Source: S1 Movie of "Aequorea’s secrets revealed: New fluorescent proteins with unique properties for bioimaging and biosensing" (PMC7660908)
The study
The authors sequence mRNA from Aequorea victoria and a related Aequorea species, clone the fluorescent protein genes they find, and characterise the proteins. One is AvicFP1, a green-emitting relative of the original GFP. They made a variant, mAvicFP1, carrying F64L and A206K (the latter chosen to prevent dimerisation), and tested it as a tag in mammalian cells.

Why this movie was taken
It is one of the tests of mAvicFP1 as a fusion tag. Human U2-OS cells were transfected with a plasmid encoding mAvicFP1 fused to histone H2B, a chromatin protein, under a CMV promoter. The single greyscale channel is mAvicFP1 fluorescence (488 nm excitation, emission 500–600 nm), reporting where the fusion is. Live confocal imaging at 37°C; the methods give a 20×/0.75 air objective for this construct. One image every 3 min, 64 frames, 3 h 9 min in total; printed clock in hours:minutes. Scale bar 10 µm (the caption says "10 mm", presumably a typo). Single panel; no untagged or mEGFP control is shown.

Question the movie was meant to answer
Where is the H2B fusion in living cells, and how does the labelled material look and behave over time?

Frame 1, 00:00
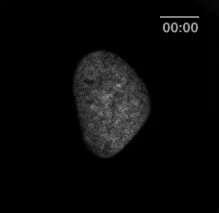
A human osteosarcoma cell is in interphase here, its genome decondensed inside an intact nucleus. H2B is one of the four core histones: two copies sit in each nucleosome, with about 147 base pairs of DNA wrapped around the octamer. Other work shows that most tagged H2B, once incorporated, exchanges only slowly, so mAvicFP1 brightness should roughly report local chromatin density. The movie asks whether this new tag lets H2B reach and stay on chromatin, and whether that chromatin can still reorganise normally in a living cell.

The fusion is confined to a smooth-edged nucleus about 27 by 19 µm, and the surrounding cytoplasm is essentially dark, so little unincorporated or mislocalised protein is detectable even with a strong CMV promoter; the display clips its darkest values, so a very small pool could be hidden. Within the nucleus, mAvicFP1-H2B forms a fine mottle: brighter patches are probably more compact chromatin, and the small dark gaps are chromatin-poor regions, possibly nucleolar or interchromatin space, although some of the finest grain is detector noise. No separate condensed chromosomes are resolved. The large nucleus and lack of prominent nucleolar voids would suit a cell late in G2, but U2-OS nuclei vary in size and ploidy, so one frame cannot fix the cell-cycle stage.

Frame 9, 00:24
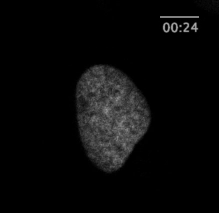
The cell is still in interphase, but its nucleus is being moved and bent. The nucleus shifts about 3.5 µm toward its narrow end, mostly after 00:12. Stage drift could explain some of this shift, but not the shallow dent that appears in one flank near the narrow end by about 00:12 and persists. Cytoskeletal forces are a likely cause: actin or microtubules, with their motors, pull and press on the nuclear envelope through linker complexes. Neither is labelled here. The edge stays sharp and the cytoplasm dark, so the envelope is probably intact.

Within the nucleus, the H2B mottle keeps almost the same grain and contrast, changing by only a few percent from frame to frame. Some gaps and bright patches can be followed for several frames, while the finer pattern shifts, as expected when stable chromatin domains jostle within an interphase nucleus. No chromosome threads are resolved and there is no measurable trend toward compaction, so late G2 remains a possibility, not a conclusion.

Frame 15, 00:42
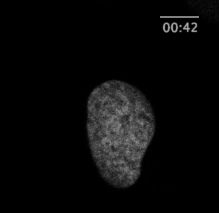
The interphase cell keeps moving and bending its nucleus, while the chromatin shows no steady progress toward mitosis. The nucleus travels another 4–5 µm, gradually at first and fastest after 00:39. A dim patch, probably a neighbouring nucleus, advances partly in another direction, so stage drift cannot explain all of the movement.

The older dent deepens from about 0.4 to 0.6 µm and becomes a clear concavity near the narrow end, whereas a shallow dent on the opposite flank appears by 00:27 and has largely gone by 00:33. Such local, reversible bending suits changing cytoskeletal pressure on a compliant lamina. The nucleus also narrows by about 6% without lengthening, through squeezing, tilting or a changed optical section.

Inside, some H2B-poor gaps last several frames as the mottle rearranges, but its contrast stays level and it does not build into threads, so there is still no sign of early compaction. H2B stays nuclear at similar brightness, as expected for stable chromatin association with little bleaching.

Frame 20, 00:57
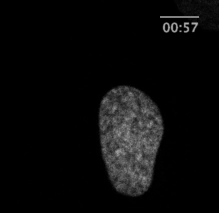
The cell's chromatin is resolving into more distinct domains while its nucleus keeps flexing. The mottle gains contrast slightly from about 00:51, with clear H2B-poor gaps by 00:54 and several brighter patches by 00:57. One bright patch in the narrower half travels with the nucleus from 00:45 onward, and a gap beside it can be followed until 00:54. Such persistence suits real chromatin domains rather than detector noise. Early compaction therefore gains some support, but no threads are resolved, and refocusing or slight rotation of the nucleus could also sharpen the pattern.

The nucleus moves about 3 µm, fastest in the first six minutes. The neighbouring nucleus advances partly the opposite way sideways, so these cells are probably moving independently. The concavity in the flank comes and goes rather than relaxing steadily: it is about 0.7 µm deep at 00:45, shallower at 00:48, deepest at about 0.8 µm at 00:51, and about 0.4 µm by 00:57. Cytoskeletal load on a springy lamina probably rises and falls within minutes. The smooth edge and dark cytoplasm suggest the envelope remains intact.

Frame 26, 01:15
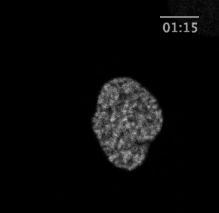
The cell is probably entering prophase: its chromatin compacts steadily, then its nucleus abruptly contracts, creases and jumps back the way it came. H2B contrast rises at every time point, even through a dimmer, softer frame at 01:03 that is probably a focus change, and it climbs faster from 01:06. By 01:15 the chromatin forms brighter clumps and short strands separated by dark channels. This sustained trend strengthens the early-compaction reading, although separate chromosomes are still unresolved. In other cells, CDK1 activity and condensin II drive this step.

The narrow end bends by 01:09 and starts to withdraw by 01:12. In the next 3 min the narrow end retracts about 6 µm while the broad end advances almost 4 µm the same way, so the whole nucleus shifts about 5–6 µm, undoing much of its earlier drift. The neighbouring nucleus makes no such jump, which excludes a stage shift. The nucleus shortens from about 27 to 24 µm, widens slightly, and gains a bumpy outline and a deep H2B-poor cleft in one flank. Mitotic rounding probably lets go of the cell's margin and the tension that held the nucleus flat and off-centre, while motors on microtubules may fold the envelope. Ordinary retraction of a migrating cell's edge could also do this. H2B remains confined, but envelope integrity is uncertain.

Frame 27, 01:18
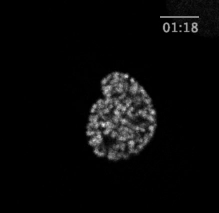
The cell is now almost certainly in prophase, its chromatin condensing sharply within 3 min. The blurred strands of 01:15 become distinct bright clumps and short rods separated by nearly black channels, including an H2B-poor space about 3 µm wide near one edge. Refocusing might sharpen the pattern, but would not readily explain this wholesale separation. The rods are probably chromosome segments cut by the optical section; whole chromosomes remain unresolved. The tagged histone is evidently being carried into compacting chromatin.

The rim becomes beaded, as though condensed segments line the nuclear envelope, where prophase chromosomes are often found in other cells. The earlier cleft and narrow lobe are gone, and a similar notch and lobe appear at the opposite end. The nucleus may have rotated by roughly half a turn, or one fold relaxed as another formed; dynein pulling on the envelope could do either.

The chromatin still keeps a nuclear outline, but a very faint haze, under 1% of the chromatin signal, now spreads several micrometres into the cytoplasm on two sides. It may be a little unbound H2B escaping a nucleus that is starting to leak, or simply cytoplasm thickening as the cell rounds.

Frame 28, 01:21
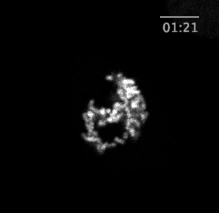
The cell has probably broken down its nuclear envelope and entered prometaphase: within 3 min its filled nucleus becomes an open tangle of chromosomes. The smooth outline is lost, chromosome arms project freely, and one bright piece lies apart near the former lobe; only the flank opposite the notch keeps its old curve. H2B is much brighter where condensed chromosomes crowd together.

The notch and the H2B-poor space seen at 01:18 have both grown into chromosome-free pockets, each roughly 5–7 µm wide, with a bar of chromosomes between them. Their centres lie about 10 µm apart, so they may mark the two asters of a forming spindle, with microtubules and motors moving chromosomes aside. This favours microtubule pulling as the cause of the notch, but no spindle marker is present, and a thin optical section could exaggerate the voids.

The faint cytoplasmic haze nearly doubles and begins to outline the cell, as expected if a small unbound pool of the fusion is now free to spread. It is still under 1% of the chromatin signal, so nearly all of the H2B is held by chromatin rather than merely confined to the nucleus.

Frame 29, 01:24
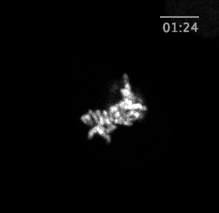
The cell is in prometaphase and is gathering its chromosomes toward the spindle equator. Within 3 min the open tangle collapses into a ragged band about 17 µm long and mostly 5–6 µm wide. The band forms where the bar of chromosomes lay between the two empty pockets, and the ring around one pocket has largely cleared. This strengthens the reading of those pockets as spindle pole regions, although the poles remain unlabelled.

Some chromosomes must have moved several micrometres. In other cells, kinetochore motors such as CENP-E, microtubule attachment and chromokinesins pushing on arms drive this congression. In U2-OS cells the first inward collapse after envelope breakdown can also come from an actomyosin network contracting on envelope remnants, without spindle microtubules (PMC6634967), so either could act here. At one end of the band, several rods lie side by side across it, as condensed arms aligned with the spindle would. Alignment is incomplete: a V-shaped pair of arms trails toward one presumed pole, a long projection extends on the other side, and faint haze there probably marks out-of-focus chromatin. H2B stays on the chromosomes throughout.

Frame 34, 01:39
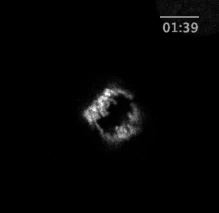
The cell has aligned its chromosomes, held them at metaphase, and then entered anaphase between 01:36 and 01:39. The ragged band tightens by 01:27 and its long projection shortens; by 01:30 a small loop of chromatin stands off the same end of the plate, probably the last arms coming in, and by 01:33 it has been absorbed. The plate also turns about 25–30° by 01:30, probably as the spindle reorients. From 01:33 to 01:36 it stays a plate about 17 µm long with only short arms protruding, as expected while opposing microtubule pulls balance.

By 01:39 two chromatin masses lie about 9 µm apart, across the former plate. Known anaphase biology is that APC/C frees separase to cut cohesin; kinetochore fibres then shorten and the spindle elongates. Arms point inward, as they would when centromeres lead. The separation axis supports poles on either side of the plate. Longer arms trail at both plate edges, and one thin strand still links the masses: overlapping arms or a bridge, unresolved here.

H2B stays on both sets, dimmer partly because the chromatin is shared and perhaps defocused. Anaphase began about 15–25 min after presumed envelope breakdown, so the tag evidently permits segregation.

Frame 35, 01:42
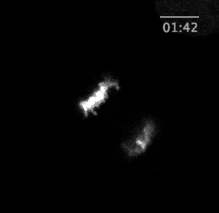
The cell is well into anaphase, driving its two chromosome sets far apart. The separation between them grows from about 9 to 16 µm in 3 min, roughly 2 µm/min, along the same axis as before. The speed and distance fit spindle elongation (anaphase B) added to kinetochore-fibre shortening: in other human cells, antiparallel microtubules slide apart in the midzone and cortical dynein pulls on the poles. No poles are labelled, so the two contributions cannot be separated.

The strand that linked the masses is no longer visible, which favours overlapping trailing arms or a bridge that resolved, although a thin or defocused bridge could be missed. Short arms still trail inward from the better-focused set, which has drawn into a narrow bar about 10 µm long. Its greater brightness probably combines late-anaphase compaction with better focus.

The sister set is dim and blurred, probably because the spindle has tilted and carried it out of the optical section; unequal segregation need not be invoked. H2B remains on both sets.

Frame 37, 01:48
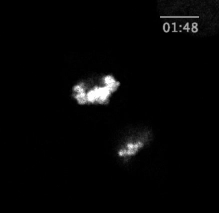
The cell is finishing anaphase and probably entering telophase: its chromosome sets have nearly stopped separating, are turning, and are remodelling into compact masses. Their separation grows from about 16 to 18 µm by 01:45, then changes little, as expected when spindle elongation ends. The line joining them swings by about 15° by 01:48 and the better-focused set turns further, so the late spindle or the separating daughters are probably rotating within the rounded cell, though the poorly focused sister makes the angle approximate. Chromatin between them remains undetectable, further favouring the earlier strand as trailing arms or a resolved bridge.

The brighter set first draws in its trailing arms by 01:45, giving a smoother bar. By 01:48 it is a thicker, lobed cup about 12 µm across, with its ends curled away from its sister, around the presumed pole. Faint H2B between the ends suggests a tilted cup or ring. In other cells, Ki-67 (PMC8786303) and BAF help bind the chromosomes into one mass as membrane wraps around it, and chromatin near the pole often stays concave. Envelope reassembly and cytokinesis are unlabelled here. The broader, rounded lobes could be early decondensation or a changed section.

The sister set shows several sharper clumps within a haze, supporting tilt rather than H2B loss.

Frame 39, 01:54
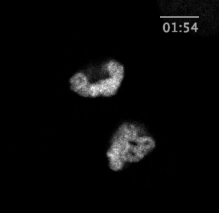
The cell is now in telophase, its two daughter chromatin masses decondensing into young nuclei. In the better-focused set, H2B dims stepwise through 01:51 and 01:54 while the mass broadens from about 12 to 14 µm; its separate bright clumps merge into an even, finely grained band with a smooth edge. The edge stays sharp, so spreading chromatin explains this better than defocus alone, and early decondensation gains support over a changed section. In other cells, falling CDK1 activity, phosphatases and nuclear import through a resealing envelope drive this step. The smooth outline suits such an envelope, which is unlabelled. The faint haze that filled the mitotic cytoplasm also drops close to its interphase level between 01:51 and 01:54, as it would if resealed nuclei were re-importing a small unbound H2B pool; flattening of the daughters could contribute.

The cup persists, opening toward the presumed pole, probably because chromosomes set around the centrosome and its microtubules.

The sister set enlarges to about 13 µm across, mostly after 01:51. That is too fast for swelling alone, so it has probably tilted or moved into the section. Its small H2B-poor gaps may be spaces between lobes. Both sets now carry similar total H2B signal in the section, which further weakens any idea of unequal segregation.

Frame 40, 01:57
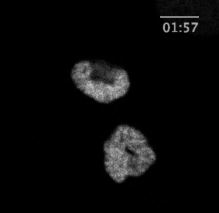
The two daughter nuclei are swelling and decondensing together, as expected once new envelopes seal and import resumes in late telophase. The cup-shaped nucleus thickens from about 4 to 5.5 µm across its band and lengthens to about 15 µm, while its brightest H2B patches fade into an even mottle. Its sister grows to roughly 13 by 15 µm with a sharper, more continuous edge. Both nuclei changing alike supports real expansion, although the sister may still be moving into the section.

The cup's hollow narrows and faint H2B spreads across its open side, so the nucleus is probably closing around the former pole region, or chromatin outside the section is rising into view. Its two tips also swap relative height, suggesting a turn of about 30°. In the sister, smaller gaps fill but one slit persists; it may be that nucleus's polar hollow seen more nearly end-on.

The cytoplasm stays dark, so H2B remains with chromatin during decondensation.

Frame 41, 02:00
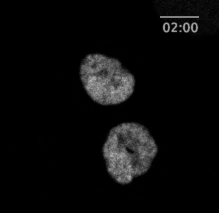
The daughter nuclei are passing from late telophase into early G1 form, and the cup-shaped one has lost its open hollow. Within 3 min H2B fills most of the former polar space, turning the cup into a notched oval about 15 by 12 µm. Chromatin expansion alone is unlikely to close a gap several micrometres wide so fast; the nucleus probably also tipped into the section, perhaps as the daughter cell flattened and re-spread. The newly filled side is dimmer, and two or three small H2B-poor gaps remain, probably remnants of the hollow or spaces where nucleoli could reform.

The sister's sectioned area grows about 17% and it rounds up, so its enlargement continues but is slowing. Its slit and marginal notch persist, favouring a real infolding or polar hollow, while dimmer chromatin spreads beside the slit. The nuclei's centres stay about 20 µm apart, although their facing edges come closer. The finely mottled H2B shows no condensed chromosomes.

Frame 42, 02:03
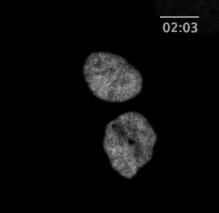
The daughter nuclei are settling into early G1 form and moving back toward each other. Their centres close from about 19 to 17 µm in 3 min, and their facing edges also approach. They move in different directions, the sister by about 2 µm, so stage drift cannot explain this. Re-spreading of the daughter cells probably carries the nuclei, perhaps with microtubules drawing them toward the unlabelled intercellular bridge.

In the formerly cup-shaped nucleus, the marginal notch flattens and the H2B-poor gaps become weaker, the clearest remaining near its far end, leaving a smoother oval about 16 by 12 µm; chromatin and envelope are probably relaxing outward, although a changed section could help.

The sister's slit shrinks to a hole about 1–1.5 µm wide, within a dim groove running roughly toward its marginal notch. The hole is nearly as dark as cytoplasm, favouring an infolding or polar channel over a reforming nucleolus. Both areas change little, so the rapid enlargement has largely slowed, with H2B still confined to the nuclei.

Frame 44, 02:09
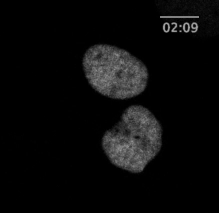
The daughter nuclei are still expanding in early G1, while one infolds along an existing groove. The formerly cup-shaped nucleus grows from about 16 by 12 to 17.5 by 12.5 µm, its area by about a fifth; its sister gains less, nearly 10% in area. H2B dims in both while each nucleus keeps nearly the same total signal in the section, as expected if a fixed histone pool spreads through a larger volume; import and cell flattening probably contribute. Expansion has therefore slowed but not ended.

In the sister, the groove's other end opens by 02:06 into a concavity on the flank, lined by dim H2B and still open at 02:09. The central hole narrows to a slit. This strengthens the infolding reading; cytoskeletal pressure, perhaps from the centrosomal side, may hold the fold open.

The first nucleus keeps an H2B-poor spot near its far end, and a clearer one appears centrally. These could be reforming nucleoli. The centres stay about 17–18 µm apart, so the inward approach has largely paused.

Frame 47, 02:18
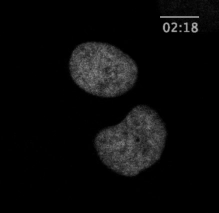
The daughter nuclei keep expanding in early G1, and the folded one is smoothing its outline. The sister gains most, over a fifth in area and about 1.5 µm in both length and width; the formerly cup-shaped nucleus enlarges by less than a tenth. H2B dims in both, more in the sister, while the total signal in each section stays nearly constant. That fits a fixed histone pool spreading through a larger nucleus, with cell flattening probably helping, and leaves little room for bleaching.

The sister's concavity broadens into a smooth bay, its dim lining fills with mottled chromatin, and the small notch near its far end nearly flattens. The groove may be a post-mitotic fold that is opening out, or a lasting crease whose walls have drawn together as the nucleus swells. The central slit survives as a hole about 1 µm wide, perhaps a trapped remnant. The kidney shape could cradle the centrosome.

The first nucleus glides about 3 µm sideways, slowing, while its sister's centre barely moves, so its cell is probably re-spreading or migrating. Its end spot fades while central H2B-poor spots persist, still candidate nucleoli.

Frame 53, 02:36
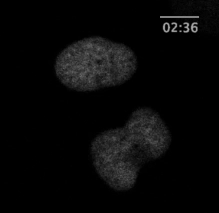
The daughter nuclei are drawing apart in early G1 and being reshaped, probably as their cells spread and migrate. Their centres separate from about 20 to 23 µm on clearly different headings, which reverses the earlier approach. The formerly cup-shaped nucleus first glides, one end advancing about 3.5 µm by 02:27 while the other trails after it by less. The trailing end then extends again by 02:30, so the nucleus turns by about 25° and stretches from about 18 to 21 µm, mostly between 02:24 and 02:30. Actin or microtubule forces through linker complexes could pull its ends apart like this.

The sister becomes bilobed. Its bay persists while a second concavity deepens to more than 2.5 µm on the opposite flank where the small notch had been, with H2B thinning between that concavity and the lasting central hole. The old groove therefore persists as a weak line where the nucleus bends, probably under cytoskeletal pressure. No bundle or centrosome is labelled.

The first nucleus keeps a central H2B-poor spot, strengthening the nucleolus reading. Both nuclei dim and blur abruptly at 02:36, as does the neighbouring nucleus, so this is probably defocus rather than H2B loss.

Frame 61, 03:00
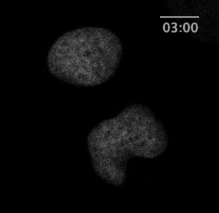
The daughter nuclei remain in early G1 while cytoskeletal forces probably keep reshaping them, one recoiling and the other folding further. The formerly cup-shaped nucleus holds its tapered end in place until 02:51, while its other end draws in by about 1 µm. The tapered end then withdraws almost 4 µm by 02:57, while the opposite end advances almost 3 µm. The nucleus therefore glides about 3 µm in 6 min, and over the interval it rounds from about 21 by 13 to 19 by 15 µm and loses its shoulder. The sister barely shifts then, excluding stage drift; detachment of the cell's rear or loss of a linker-mediated pull would fit.

The sister's bay on the side away from its partner sharpens to nearly a right angle, and the lobe beside it narrows. The opposite concavity shallows, and a third notch appears on another flank at 02:48–02:51 and is gone by 02:57, so its lamina still yields and recovers. The central hole stays visible as a small dark spot beside the bend, though smaller and fainter by 03:00.

The first nucleus carries its central H2B-poor spot along, further favouring a nucleolus. Brightness recovers only partly at 02:39 and dips again at 02:51, each time together with the neighbouring nucleus, so these swings are probably focus. H2B stays nuclear.

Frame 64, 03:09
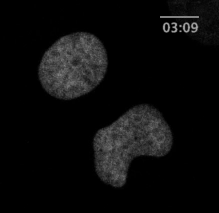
The daughter nuclei remain in early G1 and are still being turned and reshaped, probably by the cytoskeleton as their cells spread and migrate. The formerly cup-shaped nucleus glides by almost 4 µm, turns its long axis by about 30° and broadens toward a rounder shape. Its sister shifts about 1.5 µm the opposite way sideways, which excludes stage drift, and their centres stay about 24–25 µm apart.

The sister's narrow lobe tapers further at 03:03, then blunts by 03:09 as the sharp corner of its bay rounds off, so that bend is partly elastic and its load has probably eased.

The first nucleus still carries its central H2B-poor spot, now about 2 µm wide, favouring a nucleolus, and the sister's central hole also persists. Both nuclei and the neighbour brighten at 03:09, suggesting refocusing. The two daughters then carry almost identical total H2B signal in the section.

From interphase through mitosis to G1, almost all mAvicFP1-H2B stays on chromatin, and the tagged cell divides without obvious missegregation; no untagged control is shown.

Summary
H2B sits in every nucleosome, so mAvicFP1-H2B reports where chromatin is and how densely it is packed. One U2-OS cell takes its genome through division while the tag stays on it. Until about 01:03 an intact interphase nucleus is moved and bent, probably by the cytoskeleton. H2B contrast creeps up from about 00:51, climbs faster from 01:06, and chromatin condenses sharply by 01:18. Between 01:12 and 01:15 the whole nucleus jumps back 5–6 µm and contracts, probably as the cell rounds. By 01:21 the smooth outline is lost, so the envelope has probably broken down. Chromosomes gather into a band by 01:24 and hold a plate until 01:36, as expected while opposing microtubule pulls balance. By 01:39 the sister sets are apart; they reach about 18 µm by 01:45 without a detectable lasting bridge. From 01:51 chromatin decondenses and two nuclei swell, probably by import through resealing envelopes plus cell re-spreading. From about 02:00 they take on early G1 form, then turn, glide and fold until 03:09. Spindle, envelope and cytoskeleton are inferred throughout, since only H2B is labelled.

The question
The movie answers clearly where the fusion is: on chromatin at every stage. It fills the interphase nucleus (00:00), marks condensing strands (01:18), and stays on chromosomes from 01:21 to 01:48, when the envelope has probably gone and free protein could spread. Only a very faint, cell-shaped haze, under 1% of the chromatin signal, appears in the cytoplasm from 01:18 and is nearly gone by 01:54. The fusion returns to finely mottled daughter nuclei (02:03, 03:09) without obvious aggregates or progressive fading.

Whether the tag is harmless is answered only partly. This cell goes from presumed envelope breakdown to anaphase in about 15–25 min, and its daughters carry nearly equal H2B signal in the section from 02:00 to 02:18 and again at 03:09. But one division without an untagged or mEGFP control cannot exclude subtle effects. Stable nucleosome incorporation and monomeric behaviour were not measured.

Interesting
1. The prophase nucleus indents before presumed envelope breakdown; by 01:21 the notch and an internal space become chromosome-free pockets flanking the future plate. Centrosomes with dynein may indent the envelope and clear the poles. Actomyosin on envelope remnants, known to gather chromosomes in U2-OS cells (PMC6634967), could share the work. Moderately sure; test by labelling centrosomes, microtubules, actin and lamin, then inhibiting dynein or myosin.

2. The faint cytoplasmic haze comes and goes with presumed envelope breakdown and resealing. It could be a small unbound H2B pool released and re-imported, or thicker cytoplasm and stray light in a rounded cell. Unsure, because the signal is near the display's black level; test in the raw images with an import reporter and an untagged cell.

3. The daughters keep different shapes: one closes its hollow and becomes oval, while its sister keeps a slit or hole from 01:54 and is deeply bent by 03:09. The fold may be inherited from the polar hollow, then bent by cytoskeletal load. Sure of the asymmetry, unsure of the cause; test with z-stacks, lamin and centrin labels, and actin or microtubule inhibitors across many divisions.

4. Each daughter's sectioned area at 03:09 is roughly 60–67% of the mother's at 00:00, about 90 min after anaphase onset. Rapid import or mere flattening could explain this. Fairly unsure, from one optical section; test with volume measurements, an import reporter and import inhibition.

